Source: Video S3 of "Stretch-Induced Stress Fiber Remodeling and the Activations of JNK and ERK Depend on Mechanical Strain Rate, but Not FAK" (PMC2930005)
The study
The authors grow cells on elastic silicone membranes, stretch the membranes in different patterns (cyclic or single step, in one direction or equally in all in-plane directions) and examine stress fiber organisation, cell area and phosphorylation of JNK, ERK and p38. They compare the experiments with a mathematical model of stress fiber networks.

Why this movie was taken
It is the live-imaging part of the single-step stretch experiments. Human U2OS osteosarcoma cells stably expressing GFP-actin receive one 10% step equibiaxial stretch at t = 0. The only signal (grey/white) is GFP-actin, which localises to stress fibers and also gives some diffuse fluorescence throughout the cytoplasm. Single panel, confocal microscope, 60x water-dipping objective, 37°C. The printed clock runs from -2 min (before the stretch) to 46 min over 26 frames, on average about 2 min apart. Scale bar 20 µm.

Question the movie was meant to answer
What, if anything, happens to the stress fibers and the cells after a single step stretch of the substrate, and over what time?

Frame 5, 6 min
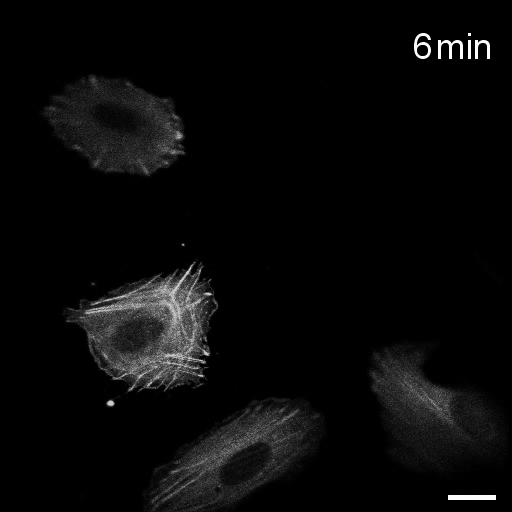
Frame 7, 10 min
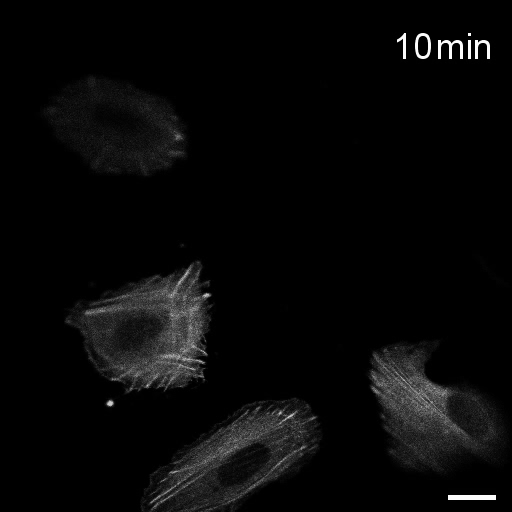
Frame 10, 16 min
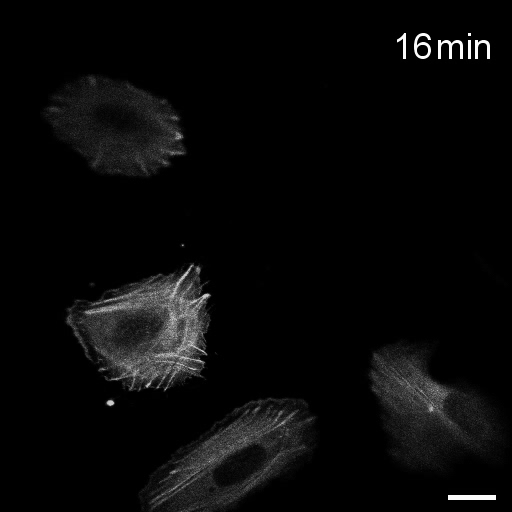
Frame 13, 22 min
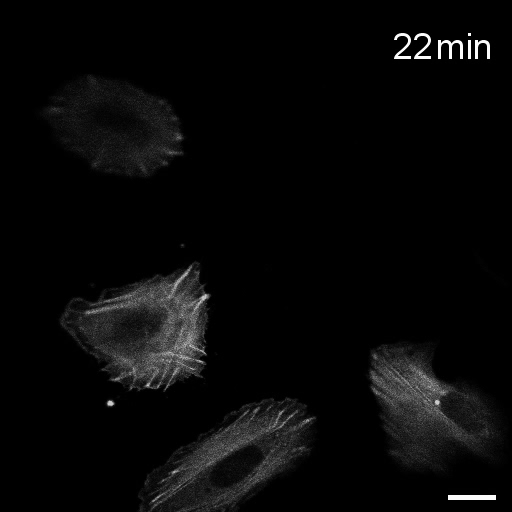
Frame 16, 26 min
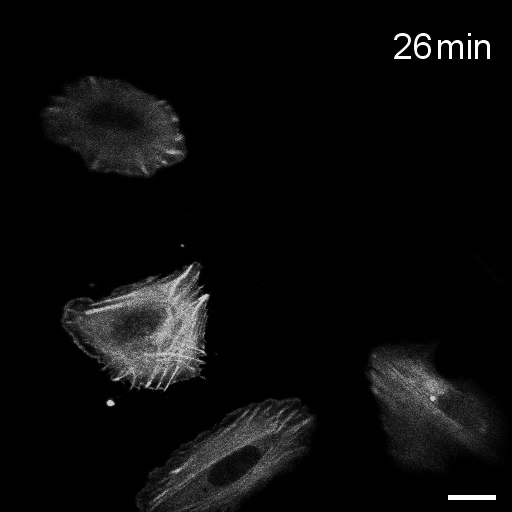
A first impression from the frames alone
Angular cell rebuilds its interior fibers into a fan converging on one corner, under a strain with no preferred direction. Seen: oblique bundles beside the nucleus bow by frame 5, form steep arcs by frame 10, and are replaced by straight diagonals by frame 16. These diagonals converge on the right corner, whose bundle tip stands out from frame 7 and looks thick by frames 19-26. The lower-edge bundles steepen in the same sense, until the two sets are roughly parallel. Frames 5, 16 and 24 are similarly sharp. Established: equibiaxial strain gives no unstrained in-plane direction. Inference: cell geometry and a surviving strong adhesion, rather than strain direction, may set the new axis. The two fiber sets might also join into longer ventral fibers. The elongated cell, under the same strain, keeps its fiber axis, so starting architecture may decide whether a cell remodels.

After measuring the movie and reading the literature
One stretched cell rebuilds its internal actin cables
After one stretch of its support, 1 of 4 cells in this movie gradually replaced its internal actin cables with a new set pointing towards one corner, although the authors report no significant change; there is no unstretched cell to compare with, so the stretch cannot be called the cause.

What cannot be tested comes first: there is no unstretched movie, only one frame precedes the stretch, and there is no adhesion marker or z-stack. The change is seen; its cause and mechanism are not.

In 1 of 4 cells, the angular one, the actin cables beside the nucleus were progressively replaced. Just after the stretch they ran obliquely down to the right. Within six minutes they bowed, by sixteen they were steep, and later straight diagonals running up to the right corner dominated. The old axis fell from 0.43 to about 0.1 of ridge signal and the new one rose from 0.13 to about 0.45. This holds in 7 of 7 brightness-matched frame pairs. Lower-edge bundles turned from 32 to about 54 degrees. A nearly horizontal set, not mentioned by the first reader, gave way after about frame 15. The corner tip strengthened only modestly once cell brightness is matched, and hardly at all in the brightest late frames.

The stretch itself was nearly equal in all directions (1.13 and 1.09) and carried the network over intact. The slow change went with left-edge protrusion, a fixed right edge and a displaced nucleus. My reading is ordinary turnover in a re-polarising cell, with bundles joining as described in U2OS cells without stretch. Against it, turning begins before most of the protrusion.

Across movies, 2 of 10 measured cells had a substantial area turned by more than 30 degrees: this one (19%) and one of three in the release movie (25%); the rest had 0-3%. The 19% depends on the cut-off, from 25% to 7%, and only 5% was reached by 24 minutes; the release cell turned mainly in its upper part and rarely beyond 40 degrees. Two quiet neighbours were measurable over only a fifth to a quarter of their area. Two of 7 step/release cells against 0 of 3 cyclic cells is too few to compare. The release cell began as a parallel array, so one case speaks against starting architecture deciding alone, and the stable elongated cell is one case for it.

The paper says stress fibers did not undergo significant disassembly and reassembly after step stretch or release, describes no measurement of these movies, and does not show them in Figs 3 or 5. Each of these two movies contains one cell that plainly remodeled, while the population statement may stand. The nearest related stretch study, a uniaxial step on gel in the same cells, gave turnover with the axis set by strain. What is left as new is one documented case, useful as a caution.

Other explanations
1. Stretch-triggered rebuilding in a susceptible cell (about 20%). For: begins within minutes of t = 0; 2 of 7 step/release cells, 0 of 3 cyclic cells. Against: 5 of 7 step/release cells show little turning; layout intact across the stretch; no burst. Decisive test (unstretched cells) unavailable. 
2. Residual strain anisotropy, 1.13 vs 1.09 (about 4%). Against: larger stretch near horizontal, new fibers near 53 deg; elongated cell with similar anisotropy stays at about 34-37 deg. 
3. Focus shift showing another layer (about 7%). For: brightness jitter, covariation with old-axis share, jump at frame 16, no z-stack. Against: 7 of 7 brightness-matched pairs keep the change, intermediate angles are visible, two thirds of the interior turn (111 -> 72 of 111 -> 53 deg) precedes frame 16. But the coarse map puts most of its >30 deg area later (0.05 by 24 min). 
4. Starting architecture decides who remodels (reader's idea; about 10%, can coexist). For: elongated parallel cell has 0 area turned >20 deg. Against: S4 upper-right cell began as a parallel array and rebuilt. One example each way.

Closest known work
Nearest: PMC4714978 (opened, passages): U2OS live imaging; arcs linked to dorsal fibers fuse during inward flow into ventral bundles anchored at adhesions, no applied stretch. Same: cell line, gradual conversion of linked bundles. Differs: no substrate stretch, no corner fan. 
PMC3933569 (opened, passages): U2OS GFP-actin, 10% step uniaxial stretch; on collagen gel fibers disassemble after ~20 min and reform along stretch; heading reports no alignment on collagen-coated silicone. Differs: uniaxial, axis set by strain. 
PMC3718327 (opened, passages): review; ventral fibers by fusion, stable adhesions at a forming rear. 
PMC2917357 (opened, passages): 10% transient biaxial stretch, actin loss and recovery in 5 min; no redirection described in passages read. 
PMC7596055 (opened, passages): fiber subtypes, cyclic uniaxial stretch and release. 
PMC11326640 (opened, passages): cell outline predicts fiber layout in fibroblasts. 
PMC3151273 (opened, passages): actin fusion label thickens bundles; caveat. 
PMC7877910, PMC2675060: search results only. 
Left as new: one documented case of a complete axis change after a near-isotropic step, inside a movie described as showing none.

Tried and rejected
Structure tensor on a wide interior box mixed fiber sets (50 -> 36 deg), replaced by ridge histograms. First affine search printed nothing; fits for top and right cells poor (r 0.70, 0.62) and not used. Raw tip brightness rejected unless matched. Threshold check of the turn map run after first submission: ranking of angular and S4 upper-right above the rest holds at the two looser cut-offs; at the strictest the angular cell falls to 0.07, still above the other S3 cells (0). S4 'mid' region turned only 24 -> 17 deg, so that cell rebuilt mainly in its upper part. Searches found no report of this case. Not done: tracking single bundles.

